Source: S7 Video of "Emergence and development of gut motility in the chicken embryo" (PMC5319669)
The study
The authors dissect the lower digestive tract from chicken embryos at embryonic days E5 to E9, film it by time-lapse, and measure movements of the gut wall. They also test the roles of neurons and of calcium.

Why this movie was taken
It compares one isolated E8 gut, freed of its mesentery, in two media. It is first in DMEM lacking calcium and magnesium (label "No Ca2+ T=1h"), then in DMEM containing both ions (label "Ca2+ 1.8mM T=33min"). T is probably the time spent in each medium; the paper does not define it. It is a single-panel greyscale stereomicroscope view, with no fluorescent marker. No gut segments are labelled in the frames. The setup is kept at 37.5°C. The stated interval is 4 s per frame; many frames in the file are repeats. The printed clock runs from 00:00 (min:sec) to 01:27:48 (h:min:sec), and the two parts are probably not one continuous recording. Scale bar 1000 µm.

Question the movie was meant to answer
How does the gut wall behave in each of the two media, and does its behaviour differ between them?

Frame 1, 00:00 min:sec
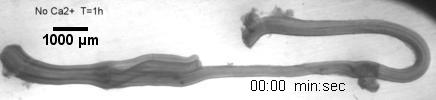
This is the lower digestive tract of an E8 chick. The thick hindgut runs from the cloacal end to the caecal junction, where the paired caeca arise and lie alongside the ileum with their blind tips pointing toward the midgut. The narrow ileum continues to a dark stub, probably the remnant of the yolk stalk, and beyond it the jejunum curves round to a ragged cut end, probably near the duodenum. I infer these segments from shape.

Around the epithelium, the mesenchyme has been forming a ring of circular smooth muscle. In other work on embryonic chick and mouse gut, spontaneous contraction waves travel along this muscle by way of L-type Ca2+ channels and gap junctions (PMC11458798), and in E12 chick they continue when nerve firing is blocked (PMC8874353). Each cell depolarises, Ca2+ enters and activates myosin. The enteric neurons are still immature, and longitudinal muscle comes later.

The experiment removes external Ca2+, then supplies 1.8 mM, asking whether motility depends on it. Mg2+ changes too, so the comparison is not purely of calcium.

No contraction ring indents the wall: the ileum and jejunum have smooth, nearly parallel borders. Whether the muscle is relaxed or still holding steady tone cannot be told from one frame. The label does not settle how long the ions have been gone, because its two times (1 h and 33 min) roughly match the lengths of the two recordings.

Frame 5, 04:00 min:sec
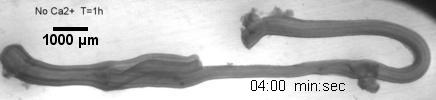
The gut wall is slackening: over these four minutes without Ca2+ and Mg2+ the whole tube widens steadily, the jejunum from about 440 to 480 µm, the ileum from 340 to 370 µm and the hindgut from 555 to 595 µm. All segments swell outward together, by 7 to 10%, and no contraction ring indents any of them. Between one minute and the next, local width differences stay within about 3 µm, below 1% of the diameter.

The simplest reading is that the circular muscle was holding steady tone and is losing it. Without Ca2+ entry, cytosolic Ca2+ falls, myosin is dephosphorylated and the ring of muscle lets the tube expand. Swelling of the tissue in the new medium could add to this. A change still in progress also suggests that the ions were removed only recently.

The bend near the cloacal end sharpens gradually as well, which fits a soft tube settling as it widens. Views a minute apart could miss a brief wave, but rings recurring along so long a tube should be caught in some of them. The tube stays intact, with no gross loss of tissue cohesion.

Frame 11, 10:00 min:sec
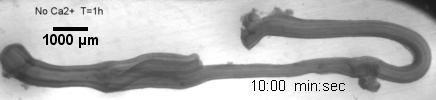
The tube keeps widening while peristalsis stays absent. Over six more minutes the jejunum reaches about 515 µm, the ileum 405 µm and the hindgut 630 µm, each a further 6 to 9%, but the rate falls toward the end. A smooth change that decays over several minutes and affects every segment fits loss of circular muscle tone. In the hindgut the inner, epithelium-lined part widens almost as much as the outer border, so the wall itself is not simply swelling outward, although swelling of the whole tissue may contribute.

No minute-spaced view catches a contraction ring, so phasic activity is absent as well as tone being lost. Brief events between views cannot be excluded.

Beside the presumed yolk stalk, the slackening ileum bows sideways, and the wall opposite the stalk rises into a low hump, about 30 µm above the neighbouring ileum. The bend near the cloacal end also becomes more marked. Both shifts are one-way and stay where they began, unlike a travelling contraction. They probably reflect a softer tube settling. Weakened cadherin adhesion without Ca2+ could make it more compliant, but that is a guess.

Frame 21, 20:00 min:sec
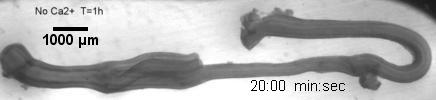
The circular muscle remains without visible peristalsis for a further ten minutes, making about twenty in total without Ca2+ and Mg2+. No sampled view catches a contraction ring on the ileum, jejunum or hindgut. The widening has slowed sharply: the jejunum gains only about 1% and the ileum and hindgut about 3%. The early, fast loss of calibre control is nearly over, as expected if most of the muscle's steady tone has already gone.

The slow deformation continues beside the presumed yolk stalk. The hump opposite the stalk roughly doubles to about 65 µm, its shoulder on the ileal side becomes more distinct, and the adjoining ileum bows further sideways. A phasic contraction would be expected to reverse or move on, so this one-way drift fits creep in a slack, soft tube better, perhaps helped by weakened Ca2+-dependent cadherin adhesion. The tube is still continuous, but only restoring the ions can show whether its muscle is still able to contract.

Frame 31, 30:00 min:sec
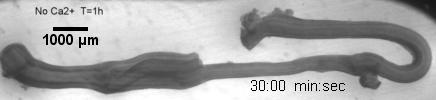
The circular muscle stays quiescent, with no visible peristalsis after thirty minutes of recording in this medium. No ring is caught indenting or travelling along the tube, and local width varies by only 1 or 2 µm from minute to minute. In other work, E8 chick gut contracts about 0.6 times a minute (PMC9465477), so a gap this long reflects suppressed activity rather than a pause between waves, although a single brief event could still be missed. The tube still widens very slowly, by about 2% in ten minutes, as if a last trace of tone were fading or the tissue were creeping.

The local deformation advances by a small amount. Opposite the presumed yolk stalk, the hump's shoulder on the ileal side becomes a slightly sharper step, and the shallow unevenness of the nearby ileal border persists. Neither relaxes or moves along the gut, so creep remains more likely than a phasic contraction. Its confinement to this region may mean the wall there is mechanically different where the stalk joins, but that is a guess.

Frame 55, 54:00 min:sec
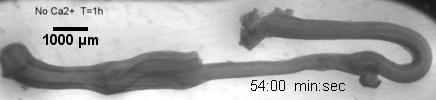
The circular muscle remains without visible peristalsis to 54 minutes of recording. No minute-spaced frame catches a contraction ring on the ileum, jejunum or hindgut, and the gut shows no sign of recovering its rhythm. The tube goes on widening very slowly, by 2 to 5% in these 24 minutes. Since the start it has gained about a quarter in the jejunum, almost a third in the ileum and a fifth in the hindgut, with little change in the distance from caeca to stalk, so the gut has expanded rather than simply shortened. Internal stores are not visibly compensating for the lost Ca2+ entry, either as waves or as tone. In some adult gut muscle, stores can drive rhythmic contractions for hours without external Ca2+ (PMC3168483), so this embryonic muscle appears to depend more on entry.

The deformation beside the presumed yolk stalk has almost levelled off. The ileum arches slightly further, while its uneven border and the darker patch in its wall, probably a fold or thicker tissue, stay essentially in place. A travelling contraction would have moved them along the tube. The gut remains continuous, but whether its muscle can still contract is untested until the ions return.

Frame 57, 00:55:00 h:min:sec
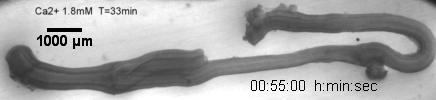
The gut is now in medium containing both ions. The label's 33 min matches the length of this recording, so the ions may have been back for only a short time. The switch itself was not filmed, and the recording restarts with the gut slightly repositioned, so its displacement is not motility. Up to the end of the ion-free part, the circular muscle shows no contraction ring.

In the new medium the tube is intact, and the ileum and hindgut are still as wide as the slack gut was, about 465 and 665 µm. The straight jejunum, smooth and nearly parallel before, is now faintly wavy toward its cut end, with narrowings of about a tenth on either side of a wider stretch. These could be shallow contraction rings, as expected if Ca2+ entry again activates myosin, but one view cannot separate them from steady tone or a change in how the tube lies. Travel or recurrence would decide it.

The ileum near the presumed yolk stalk looks smoother and its darker patch is fainter, while the hump persists. Handling or rotation could explain this as well as returning tone.

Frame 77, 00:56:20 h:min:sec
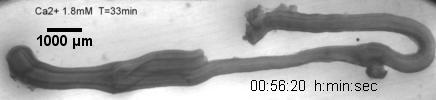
Contraction returns within this first minute and twenty seconds. The ileum is at first as wide as the slack gut. From about 40 seconds it constricts at its caecal end and again toward the yolk stalk, and the two constrictions join along the segment by the end. Near the caeca the diameter falls from about 505 to 445 µm, a narrowing of roughly 12% by both walls. That is far faster than any change in the ion-free gut.

The jejunum fires its first clear ring at almost the same moment. It appears in the straight part near the loop about 55 seconds in and travels toward the cut end at about 40 µm/s, narrowing the tube by up to a tenth. The hindgut is already pulsing weakly near its cloacal end, about once every 35 to 40 seconds and by only 1 to 2% of its width. The loop is still quiet.

Restored Ca2+ entry probably lets depolarised muscle cells activate myosin again, and travel of a ring implies that excitation passes between cells, in other work through gap junctions (PMC11458798). The ion-free block is therefore reversible. Mg2+ returned too, so the movie cannot assign the effect to Ca2+ alone.

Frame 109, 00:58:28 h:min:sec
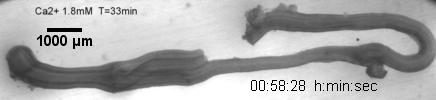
The circular muscle now sends repeated contraction waves along the gut. In these two minutes, rings enter the straight jejunum from its cut-end side about once a minute and travel toward the loop at roughly 35 to 40 µm/s, each narrowing the tube by 7 to 10% as both walls move inward. Within this interval the loop, quiet until now, begins to contract as the rings reach it.

The ileum constricts about once a minute too, more weakly, by around 3%, and almost in step along its length, which suggests that several sites fire close together. Between contractions neither segment regains its starting width: the jejunum falls from about 515 to 480 µm and the ileum from 420 to 410 µm. The hindgut narrows a little as well and pulses by 1 to 2%, while its small, quick ripples grow clearer.

The muscle is thus rebuilding both phasic waves and steady tone. Each wave needs a burst of Ca2+ entry, while tone probably reflects a raised resting level of myosin activity between bursts, though how the two are linked here is a guess.

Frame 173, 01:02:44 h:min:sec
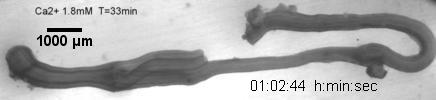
Rhythmic waves are now established in every part of the small intestine. About five or six rings pass along the straight jejunum in these four minutes, one every 50 seconds or so, each narrowing it by 7 to 10%. Their source has changed: rings near the first minute and again soon after start on the loop side and travel toward the cut end at about 50 µm/s, after which rings come from both sides. The inner wall of the loop pulses at the same rate.

The ileum contracts about every 75 seconds. By the end of the interval the constriction begins in mid-ileum and spreads both ways, to the caecal end and to the yolk stalk. Two waves leaving one site is what a local depolarisation in a connected muscle sheet should produce, and waves in chick guts of this age are mostly of this kind (PMC8874353). The hindgut beats faster, about 2.4 times a minute, but by only 2 to 3% of its width.

Tone rises alongside. The hindgut drops to about 600 µm and the ileum below 400 µm, so the muscle is holding as well as pulsing.

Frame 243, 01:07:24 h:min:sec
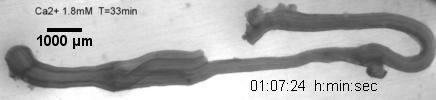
The waves become more ordered as tone levels off. In the straight jejunum rings recur about every 55 to 60 seconds. Many now start on the loop side and meet rings coming from the cut-end side. Where two meet, both stop, because muscle behind each ring is still refractory. In other work colliding waves in chick gut annihilate in this way (PMC9465477). The loop's inner wall pulses in time with these rings.

The ileum changes its pattern. For the first minutes its two halves fire separately and the constrictions die out partway. In the last minute or so one starts at the caecal end and sweeps the whole segment to the yolk stalk, at about 45 µm/s. The hindgut shows its clearest rhythm so far, a little over two beats a minute, with ripples of 2 to 3% travelling from the cloacal side toward the caeca at about 35 µm/s.

The jejunum stays near 470 µm and the ileum narrows slowly to about 385 µm. Muscle that conducts whole-segment waves suggests that coupling between cells is recovering along with tone.

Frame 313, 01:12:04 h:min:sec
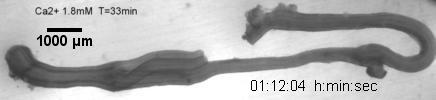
The ileum is now paced from its caecal end. Ring after ring, about every 75 to 80 seconds, starts beside the caeca and runs the length of the ileum to the yolk stalk, toward the mouth end of the gut, at about 25 µm/s. Each is shallow, some 10 µm or 3% of the width, but the order along the tube is consistent from wave to wave. An embryonic gut can carry such mouthward waves because they are conducted by the muscle itself and are not yet steered by nerve reflexes.

In the straight jejunum deeper rings of 7 to 10% recur about once a minute. They enter from both ends and collide partway, somewhat nearer the cut end, so neither pacing site controls the whole stretch. The loop pulses at the same rate. The hindgut keeps its faster rhythm, nearly two beats a minute, and its small ripples again move mostly from the cloacal side toward the caeca.

Mean diameters hardly change, at about 465 µm in the jejunum and 385 µm in the ileum, so steady tone has nearly reached a plateau under the waves.

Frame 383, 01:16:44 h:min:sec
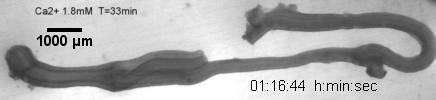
The same pacing pattern holds for these nearly five minutes. Rings leave the caecal end of the ileum and travel to the yolk stalk at about 25 to 30 µm/s, roughly every 75 to 80 seconds. In the straight jejunum rings enter from the cut end and from the loop, about once a minute at the cut end, and cancel where they meet. That meeting place moves along the tube toward the loop during the interval, so the cut-end site is winning more of the jejunum.

Such a shift is expected when two sites compete: whichever fires earlier captures more muscle before the opposing wave arrives, and the captured stretch is then refractory. It need not mean that either site holds specialised pacemaker cells. In one model of chick gut at this age, sites of origin arise at random from muscle that can depolarise spontaneously (PMC9465477).

The outer wall at the entrance to the loop flattens and rounds out as these rings pass. The hindgut continues at about two beats a minute with ripples of 2 to 3%. Mean calibre is steady throughout, so waves now ride on a stable level of tone.

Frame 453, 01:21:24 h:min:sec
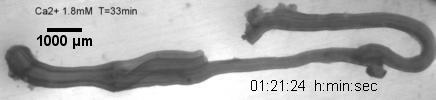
Waves from the cut end now drive most of the straight jejunum. Rings start there and cross toward the loop at about 35 µm/s, narrowing the tube by 7 to 10%, and most pass through the stretch where they used to meet opposing rings before colliding close to the loop. They recur about every 75 seconds in mid-jejunum. Some rings at the cut end fade before getting far, probably because the next muscle has not recovered from the previous wave.

The ileum keeps its one-way train from the caecal end to the yolk stalk, with a ring about every 75 seconds. They travel at about 24 µm/s, so one wave is still on the segment when the next leaves the caeca. The hindgut goes on beating weakly about twice a minute.

Mean diameters do not change, so the narrow ileum reflects sustained tone, with each wave adding only about 3%. Continued rhythm at constant tone shows that the muscle cycles Ca2+ and recovers between beats, rather than simply staying clenched.

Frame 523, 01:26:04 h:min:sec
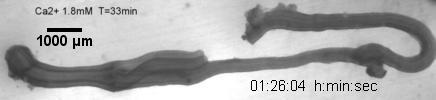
The jejunum is firing faster at its cut end than the rest can follow. Rings arise there about every 45 seconds, but only some travel on, so mid-jejunum contracts about every 70 to 85 seconds. The others fade within a few hundred micrometres. That is how a conducting muscle with a refractory period behaves when one site outpaces it. Through most of the interval the surviving rings run toward the loop and collide near it with rings from the loop side. Toward the end the order breaks down and rings from the loop push further back.

In the ileum the one-way train from the caecal end to the yolk stalk continues, at intervals of about 60 to 90 seconds. The waves are now slower, about 20 µm/s, against 25 to 30 µm/s some fifteen minutes earlier. Conduction may be slowing as the muscle tires or as waves follow one another into less recovered tissue, but that is a guess.

The hindgut still beats about twice a minute by 2 to 3%. Mean calibre is unchanged in all segments, so tone is steady while the wave pattern shifts.

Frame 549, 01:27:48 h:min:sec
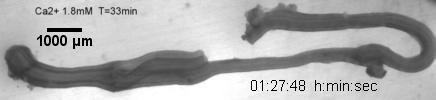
The gut ends the recording still contracting rhythmically. In the straight jejunum a ring from the loop side travels toward the cut end, meets one there after about 50 seconds, and a further ring follows near the loop before the end. The dip that becomes clearer near the loop is this next ring. Each narrows the tube by about 7%. In the ileum another shallow ring leaves the caecal end for the yolk stalk, and the step where the ileum widens sharpens and softens as waves pass through it. The hindgut keeps its small beats, about twice a minute.

The direction of jejunal waves has changed more than once since the ions returned, which suggests that no single pacing site commands this muscle yet.

Overall, the ion-free gut lost calibre control and showed no waves, whereas the gut with ions regained steady tone and propagating contractions in jejunum, ileum and hindgut. Ca2+ entry probably supports both, and the block is reversible. Mg2+ changed with Ca2+, and one gut was filmed, so the movie alone does not prove which ion matters.

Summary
In the E8 chick gut, circular smooth muscle surrounds the epithelium. In other work, contraction waves travel along it by way of L-type Ca2+ channels and gap junctions (PMC11458798). Without Ca2+ and Mg2+ (00:00 to 55:00), no wave was seen, and the whole tube widened, fast for ten minutes and then slowly: the jejunum by about a quarter, the ileum by almost a third and the hindgut by a fifth. This probably reflects loss of steady muscle tone, perhaps with some tissue swelling. The slack ileum also bowed beside the presumed yolk stalk, raising a hump.

With both ions (00:55:00 to 01:27:48), the first clear rings appeared in ileum and jejunum within a minute, and the hindgut pulsed weakly from the start. The tube then narrowed again for about ten minutes and held. Jejunal rings, 7 to 10% deep, recurred about once a minute at 35 to 50 µm/s, from either end, and cancelled where they met. The ileum carried shallower rings, about 3%, every 75 seconds. From about 01:07 they ran one way, from caecal end to yolk stalk. The hindgut beat about twice a minute by 2 to 3%.

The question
The two media give clearly different behaviour. Without the ions the wall shows no waves and slackens. With them it regains both tone and propagating contractions in jejunum, ileum and hindgut. Ion-free frames are a minute apart and frames with ions 4 seconds apart. Even so, frames a minute apart with the ions show local jejunal width changes of about 14 µm, against 1 to 2 µm without them, so the absence of waves is not just sparse sampling.

The block is reversible, so the muscle survived ion removal. The labelled times match the lengths of the two parts, so they may be recording lengths. The switch was not filmed, this is one gut, and Mg2+ changed with Ca2+, so the movie alone does not prove that Ca2+ is the cause.

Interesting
1. The gut widens without the ions and narrows by 11 to 19% when they return, so embryonic muscle seems to hold steady tone as well as pulse. The width changes are clear, their cause less so, because the caeca-to-stalk distance hardly changes and swelling may add to the widening. A myosin inhibitor in normal medium should reproduce the widening if it is tone, and restoring Mg2+ alone would show whether Ca2+ is needed.

2. The ileal rhythm becomes one-way. Early contractions are nearly in step or start in mid-ileum, but from about 01:07 nearly all run from the caecal end toward the yolk stalk, slowing from about 45 to 20 µm/s. The caecal junction may have become the fastest site. I am fairly sure of the direction and unsure of the reason. Cutting the ileum from the caeca, or Ca2+ imaging of the junction, would test it.

3. The hindgut beats about twice as fast as the jejunum but far more weakly, and the jejunal cut end late on fires faster than mid-jejunum can follow. Refractory time or coupling may differ between segments, and a cut may raise excitability. Confidence is moderate. Isolating each segment and pacing it at set intervals would measure refractory time directly.

